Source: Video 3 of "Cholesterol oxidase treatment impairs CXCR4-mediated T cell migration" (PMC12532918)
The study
The authors lower membrane cholesterol in human T cells moderately with cholesterol oxidase (ChOx) and test what this does to the chemokine receptor CXCR4 and to responses to its ligand CXCL12.

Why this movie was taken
It belongs to a set of four single-particle tracking movies: untreated or ChOx-treated cells, each on fibronectin alone (steady state) or on fibronectin plus CXCL12. If it is Video 3, the cell is untreated and on fibronectin alone; the frames carry no label to confirm this. Filmed is a live Jurkat cell lacking its own CXCR4 and transiently expressing CXCR4 fused to monomeric AcGFP (green), sorted for low expression. TIRF microscopy (100x objective, evanescent field about 90 nm deep, 37 °C) shows receptors at the membrane near the coverslip; spot intensity is used to estimate receptors per particle. Single panel, 500 frames at 10 frames/s, about 50 s. No scale bar is visible.

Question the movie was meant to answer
How do CXCR4 particles move at the cell membrane, and how are they organised, in this condition?

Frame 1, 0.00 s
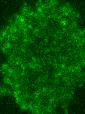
CXCR4 is a seven-pass G-protein-coupled receptor that T cells use to sense CXCL12, signal through Gi and migrate directionally. Here its AcGFP-tagged form is the only CXCR4 in a Jurkat cell attached to fibronectin, probably through integrins. Receptors diffuse in the plasma membrane, where collisions, the cortical actin beneath and the surrounding lipids, cholesterol included, affect how far they move and whether they pair or cluster. In earlier single-particle work on T cells, resting CXCR4 was mostly monomers and dimers, and CXCL12 produced larger, slower nanoclusters. The experiment asks whether that behaviour depends on cholesterol; this cell is probably the untreated, ligand-free baseline, though nothing in the frame confirms it.

The cell is already spread, with a broad footprint and a lobed margin that suggests small protrusions. CXCR4 is scattered across the adherent membrane as many faint puncta over a diffuse haze, probably receptors too crowded or too fast to resolve. A few brighter spots lie mostly toward the margin, while the centre is dimmer. The bright spots could be several receptors together, overlapping neighbours, or vesicles close to the membrane; the dim centre may simply sit farther from the coverslip, since TIRF signal falls steeply with distance. Mobility cannot be judged from one frame.

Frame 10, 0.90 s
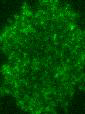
CXCR4 rearranges within the membrane in under a second while the cell itself holds still: the lobed margin keeps its shape, yet most puncta cannot be matched from one moment to the next. Receptor diffusion probably contributes, but photon noise, video compression, chance overlap and small vertical movements of membrane or vesicles in the evanescent field would also make dim spots flicker, so this turnover is not yet a measure of mobility.

One bright spot near the upper right margin may be the same particle throughout. It dims, brightens again and ends nearer the edge, displaced by roughly a tenth of the cell's width. That would suit a mobile receptor group or a vesicle, though replacement by a neighbour is possible.

The lobe on the left margin repeatedly brightens in nearly the same area, suggesting close membrane contact or locally crowded receptors. The centre stays dimmer, so that difference reflects lasting membrane geometry or receptor density rather than momentary fluctuation.

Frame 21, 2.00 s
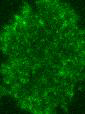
CXCR4 is not moving uniformly: most puncta still turn over too quickly to match, but a few can be followed. Just inside the upper left margin, a compact spot stays at nearly the same place from about 1.4 s, ending as one of the brightest. This would suit a slow or confined receptor group, perhaps held by the actin cortex, or a vesicle docked near the membrane; different receptors successively visiting a closely attached fold would look similar. Its brightening does not by itself show receptors joining, because a slight approach to the coverslip would also raise the signal. A second spot beneath the top margin stays within a small area from about 1.3 s, and a diffuse patch right of and below the centre keeps returning, probably an area of close contact or denser receptor.

The bright spot at the upper right is still present after 0.9 s and takes its last short steps toward the margin until about 1.2 s, then is lost. Its successive positions support one mobile receptor group or vesicle; it may then have bleached, dispersed or left the evanescent field. The left marginal lobe has faded despite keeping its outline, so its earlier brightness was less stable than I suggested.

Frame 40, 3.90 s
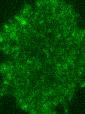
CXCR4 is being held at one place just inside the upper left margin. The compact spot from the last note dims until about 2.4 s, but signal at essentially the same point strengthens again from 2.6 s, shifts slightly toward the edge at 2.8 to 2.9 s, and is back in nearly every moment from 3.0 s. It is brightest at 3.9 s, when a short streak joins it to the edge.

The edge spot is bright at 3.6 s, but the inner place already held signal before then, so the pair gives no evidence of inward transport. A slow or confined receptor group, perhaps corralled by the cortex, would look like this; so would a small fold in lasting contact with the coverslip that different receptors pass through. Brightness alone cannot separate them.

The left lobe brightens around 2.8 to 3.0 s and then fades, while the patch right of and below the centre weakens after 2.3 s. The cell outline barely changes, so this reshuffling occurs without noticeable spreading or retraction.

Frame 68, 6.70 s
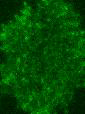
CXCR4 keeps occupying one small stretch of the upper left margin. The inner spot stays in nearly the same place throughout, strongest at 4.4, 4.8 and 5.8 s and only slightly deeper in the cell around 5.2 to 5.6 s, before weakening into a diffuse patch by 6.7 s. The neighbouring small protrusion has the largest flare of this interval, rising from about 5.0 s, peaking near 5.3 s and declining after 5.7 s.

This recurrence makes inward transport unlikely. It suits a place where receptors are denser, slower or closer to the coverslip: a cortical trap, a fold in steady contact, or a confined group. The flares themselves say little about which, because relative to its own brightness this margin has so far fluctuated no more than the cell interior, by about 10% over half a second in both. Random comings and goings of a limited number of receptors could produce that, without a special ruffling movement.

Elsewhere puncta keep turning over, and the lower margin brightens only intermittently. The dim centre persists, with no progressive clustering visible.

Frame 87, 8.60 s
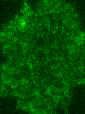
The cell is quietly losing contact along its lower right edge: the area carrying CXCR4 signal there shrinks by about a fifth from its early extent by 8.6 s, leaving a sharper, brighter corner on the right lobe. The membrane may be retracting or lifting out of the evanescent field; the receptor signal cannot tell which.

Elsewhere receptors still flare along the margin without forming a growing cluster. In the lower left margin the strong flash at 7.6 s lasts essentially a single moment, weak 0.1 s before and mostly gone 0.1 s after. Such a brief event could be receptors or a vesicle passing, a membrane dip or chance overlap, and is no sign of stable assembly.

The upper left site weakens between about 7.5 and 8.1 s, then re-forms from 8.2 s as one compact spot at its usual place, the brightest in the cell at 8.6 s. The right margin is brighter than before from about 7.7 s, with a patch holding nearly the same place from 8.0 to 8.6 s, so the upper left is not the only favoured edge. The interior remains dim, with most puncta too short-lived to track by eye.

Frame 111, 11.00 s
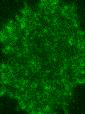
CXCR4 settles briefly at fixed points on the margin. At the tip of the left lobe, low on the left side, a compact spot stays at virtually the same place from 9.8 s to 11.0 s, brightest at 10.2 s and then fading but not lost. Such stillness while most puncta turn over would suit a confined receptor group, a docked vesicle or a small lasting contact of the lobe with the coverslip.

The corner of the right lobe stays bright from about 9 s, nearly twice its level in the first seconds, as the lower right edge beside it remains drawn back and recedes slightly further. Membrane may be folding or pressing down at that corner, or receptors may be concentrating there.

The upper left site holds signal until 9.8 s, though less compactly than at 8.6 s, weakens at 10.2 s, returns at 10.6 s and weakens again by 11.0 s, when a neighbouring patch farther down the margin is brighter. Both are present together at 10.6 s, so I cannot say receptors moved from one to the other. The dim centre persists, and no dominant cluster grows.

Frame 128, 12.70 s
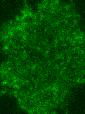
CXCR4 signal at the upper left margin goes from one compact focus to a broken band. The inner spot is present at 11.3 s, peaks at 11.6 s with signal reaching toward the small protrusion, thins to a streak by 11.8 s, and is compact again at 12.1 s. By 12.7 s several patches run from the protrusion down toward the left lobe. Across the movie so far, bright patches have blurred outward over a few tenths of a second in the interior, as laterally diffusing receptors would, but less so at this margin. Receptors there may be slower or confined; folds in contact with the coverslip could also keep the pattern in place.

The spot at the tip of the left lobe flares again at 11.4 to 11.6 s in the same position and is gone by about 12.2 s, so that place held receptors, on and off, for over two seconds. A separate spot on the lower left margin peaks at 11.3 s and is lost within about half a second.

The corner of the right lobe keeps its signal throughout, suggesting steadier membrane contact or a lasting receptor-rich edge. The footprint changes little here.

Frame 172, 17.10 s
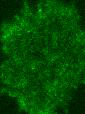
CXCR4 now forms a persistent band along the upper left margin, while the right margin flares twice. The right-hand patch is strong at 12.9 s and again at 14.8 to 15.0 s, fading within about half a second after each peak. Receptors gathering there briefly, or that edge settling toward the coverslip, could both produce this; the return to nearly the same place suggests a local property of the edge.

Along the upper left, signal is strongest near the base of the small protrusion at 13.4 s, farther down the edge as a streak at 14.2 s, then in the protrusion at 14.9 s. It spreads out by 15.6 s, and by 17.1 s the lower end leads again. There is no one-way flow and no gathering into a single cluster; shifting membrane contact and receptors moving along the edge remain equally possible.

The lower left margin brightens from about 16.5 s. The corner of the right lobe weakens by 17.1 s, so the steadier contact I suggested there did not last. A compact spot beside the protrusion stands out only at 17.1 s. Left of the centre, signal is raised at 14.2 and 17.1 s, perhaps by chance.

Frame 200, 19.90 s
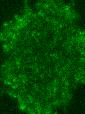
CXCR4 is enriched at the lower left margin for almost the whole interval, the rise that began around 16.5 s now holding rather than flickering. Just above it, the tip of the left lobe carries a compact spot at the same point where one sat at 9.8 to 12.0 s, brightest at 17.6 and 18.2 s and still faintly present at 19.8 s. Its return suggests a fixed feature, such as a cortical trap or a small adhesion-like contact, that receptors can occupy more than once.

The upper left margin behaves in the opposite way at first: its shoulder, below the small protrusion, is at its dimmest so far at 17.6 s and recovers by 19.9 s, when separate spots also lie farther down the edge. The right margin brightens from 19.4 to 19.9 s. These edges need not be coordinated.

The compact spot beside the protrusion is gone at once, arguing against a stable, immobile receptor cluster, and the signal left of the centre also fades. The rim is thus more strongly contrasted with the interior at the end, but no single cluster dominates.

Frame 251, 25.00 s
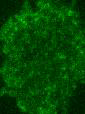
CXCR4-bearing membrane briefly extends on the left side: the lobe just above the left notch brightens to a peak around 24 s, and from about 23 s the notch below it carries more signal than before. The lobe may be protruding or settling onto the coverslip; receptor entry alone would brighten the lobe but would not readily fill a gap.

The rest of the rim does not consolidate. The shoulder thins by 20.8 s, refills by 21.6 s and forms a compact wedge at 22.4 s, with a band running down the edge. By 24.2 s the base of the small protrusion leads, and at 25.0 s the shoulder is bright again, with a streak crossing that base. Receptors could be moving between these places, or contact could be shifting.

The right margin falls after about 21 s and is weak at 24.2 s, so its late rise was transient. The lower left margin keeps its raised signal until about 23 s and then drops. A loose interior patch below and right of the centre is recognisable by 22.4 s and still there at 25.0 s. Its shape changes, so it is not one fixed particle.

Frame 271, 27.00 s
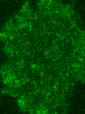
The left side gives up its brief extension: CXCR4 signal in the lobe just above the left notch falls by about a third from its peak to 26 s, and by 27.0 s the notch is open again. Membrane there has probably lifted or withdrawn, since the gap and the lobe change together.

The signal also shifts for a moment from the upper left toward the lower left. The shoulder is a broad patch at 25.7 s, smears along the edge by 26.0 to 26.3 s and is patchier and dimmer by 27.0 s. The left lobe below the notch shows scattered spots and then a bright patch by 27.0 s, while the margin at the lower left recovers from 26.7 s. Neighbouring edges rising and falling on their own schedules give no sign of receptors flowing from one to the other, although no particle can be followed between them.

The interior patch below and right of the centre is lost by 25.3 s. A compact spot left of the centre emerges around 26.8 s and is sharpest at 27.0 s, in the same place; it could be a receptor group, overlapping receptors or a vesicle.

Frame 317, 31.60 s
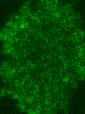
The cell keeps withdrawing at its lower right, where the area carrying CXCR4 signal is now about two fifths smaller than at the start, although the total footprint is nearly unchanged. This is slow remodelling of the adherent edge, on a scale of many seconds, beneath the much faster flicker of receptors.

Receptor signal swings back to the upper left, so the tilt toward the lower left was short-lived: both lower left patches have weakened by 27.8 s, and the margin below the notch brightens again only from 29.3 s, forming a thin rim by 30.8 s. Along the upper left, the brightest stretch lies down the edge at 28.5 s, includes the small protrusion at 29.3 s, concentrates at the shoulder at 30.1 s and is a compact shoulder focus again at 31.6 s. This further return supports a lasting receptor-rich or contact-prone stretch more than one stable cluster; what sustains it is not visible.

The compact spot left of the centre is gone by 27.8 s, so it was no long-lived cluster. Near the lower right margin, a spot holds nearly one place from 30.8 to about 31.4 s, perhaps a slow receptor group or a vesicle.

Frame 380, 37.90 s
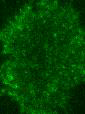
The cell begins to fill the gaps along its left side. From about 33 s CXCR4 signal rises in the left notch, in the dark gap at the lower left and in the notch beside the small protrusion, while the lower right edge stays drawn back. Membrane is probably protruding or settling onto fibronectin on the left; the rise over several seconds is too slow and too broad for a passing receptor group.

The lobe above the notch is brightest around 35.8 s, where a compact spot can be followed close to one place for nearly a second. Along the upper left, the small protrusion leads at 33.7 s and the shoulder at 34.8 s, and the shoulder and that lobe together at 35.8 s, before the band weakens by 37.9 s. Below the notch, receptors appear as a thin edge streak at 33.7 s, spots at 34.8 s and a bright patch with a streak reaching inward at 37.9 s. Folds and local gathering are both possible.

The small lobe at the lower left corner dims around 35.5 to 36 s and returns by about 37 s, so it probably lifted rather than retracted for good. A patch below and right of the centre shows intermittently. The compact spot above and right of the centre is new at 37.9 s.

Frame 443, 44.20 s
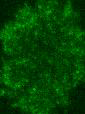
The left-side filling continues, and the outline shifts in several places. CXCR4 signal in the lower left gap and the left notch keeps rising. The notch between the small protrusion and the top margin fills almost to the cell's own level around 40 to 43 s, then partly reopens by 44.2 s, and a lobe on the upper right brightens from 43 s. The membrane may be protruding there, or existing membrane may have settled into the evanescent field; a lasting gain would suggest the former, a reversal the latter.

The rim is now more strongly contrasted with the interior than in earlier intervals, mostly on the left. Along the upper left, the band runs from the small protrusion to the shoulder and down the edge at 39.0 s, breaks into separate patches by 40.0 s, and weakens by 42.1 s. At 43.2 s it flares mainly at its lower end, then spreads into a broad, deeper band by 44.2 s. Below the notch, the bright patch elongates and fades by 41.0 s, then returns as a curved edge. No cluster grows steadily.

The compact spot above and right of the centre is gone within 0.2 s. The patch below and right of it recurs with changing shape.

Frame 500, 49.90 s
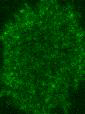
CXCR4 remains concentrated toward the rim to the end: over the last seconds the rim is still about 1.4 times as bright as the interior, slightly more than at the start, and the even look at 49.9 s is a momentary dip. No cluster has grown. The whole cell's signal has declined steadily, by about a quarter over the movie, which probably reflects photobleaching rather than receptors leaving.

Along the upper left, the shoulder focus at 45.2 s gives way to a narrow band at 46.1 s. By 47.0 s the shoulder itself is weak, and signal lies at the lower end of the band and near the small protrusion. Signal continues to fill the left notch and is strongest there in the last second, while the lower left gap keeps most of what it gained, so membrane has probably spread or settled along that side. The upper right lobe dims and partly returns, favouring varying coverslip contact over steady protrusion.

A compact spot near the centre holds nearly the same place from 47.8 to about 48.5 s, and one appears there again at 49.0 s, perhaps a confined receptor group or vesicle. The lack of progressive clustering is compatible with a ligand-free baseline but does not establish one.

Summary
CXCR4, the T cell's receptor for CXCL12, diffuses in the plasma membrane, where actin, lipids and other receptors limit its movement and grouping. This Jurkat cell was already spread at 0.00 s, with CXCR4-AcGFP appearing as faint puncta over a haze, brighter toward the margin than at the centre. Most puncta could not be followed for even half a second.

The upper left margin was the brightest stretch almost throughout: as a compact spot held at nearly one place around 3.0 to 4.4 s and at 8.6 s, and as a shifting band from about 12.7 s. Relative to its brightness it fluctuated no more than the interior, so its flares need no special ruffling; denser receptors or closer membrane contact would suffice. Other edges flared briefly, such as the right margin at 12.9 and 14.9 s.

More slowly, the outline remodelled. The lower right edge drew back from about 6 s. The left notch filled briefly at 23 to 25 s, then again with the lower left gap from about 33 s, while total footprint changed by only about 1%. Whole-cell signal fell steadily by about a quarter, probably through photobleaching. The rim stayed about 1.3 to 1.4 times as bright as the interior, and no cluster grew.

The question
The movie answers this partly. CXCR4 appears as many dim, short-lived puncta with a few brighter spots and no lasting large cluster (0.00, 17.10, 27.00 and 49.90 s). Patches of signal blur outward over tenths of a second, as expected if particles move laterally in the membrane, and they blur less at the upper left margin, where receptors may be slower or confined. A small minority of spots can be followed, such as one moving outward at the upper right until 1.2 s and one nearly fixed at the tip of the left lobe from 9.8 to 12.0 s, so mobile and confined particles coexist. In similar resting cells about 82% of CXCR4 particles were mobile and about 65% were monomers or dimers, and CXCL12 slowed them (PMC9315926).

The two companion movies that file order assigns to CXCL12 show lasting bright central patches that do not blur outward; this cell and the other companion on fibronectin alone do not. That fits a ligand-free baseline, although those patches could be internal receptor stores and each condition is one cell. I cannot read receptor number from brightness, and an effect of cholesterol needs comparison across many cells.

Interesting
1. The upper left margin is favoured throughout (6.70 and 17.10 s, for example), and signal there blurs outward less than in the interior. It could be a confining cortical zone, steady close contact or early polarity. I am fairly sure of the recurrence, unsure of its cause. Co-imaging a uniform membrane dye would separate contact from receptor enrichment, since membrane topography alone can mimic clusters (PMC11217499); LifeAct and Arp2/3 inhibition would test for actin's role.

2. The tip of the left lobe holds a compact spot at the same point from 9.8 to 12.0 s and again from about 16.8 to 19.8 s. It might mark a cortical trap, a docked vesicle or a small adhesion. I am fairly sure that it stays put, not what it is. Clathrin, Rab11 or paxillin markers would help.

3. The cell gives up its lower right edge (from about 6 s) and fills its left notch and lower left gap (from about 33 s). It may be shifting its adhesion slowly leftward, though height changes could look the same. I am fairly sure of the redistribution, not the mechanism. Interference reflection microscopy with and without integrin blockade would distinguish new adhesion from a change in height.

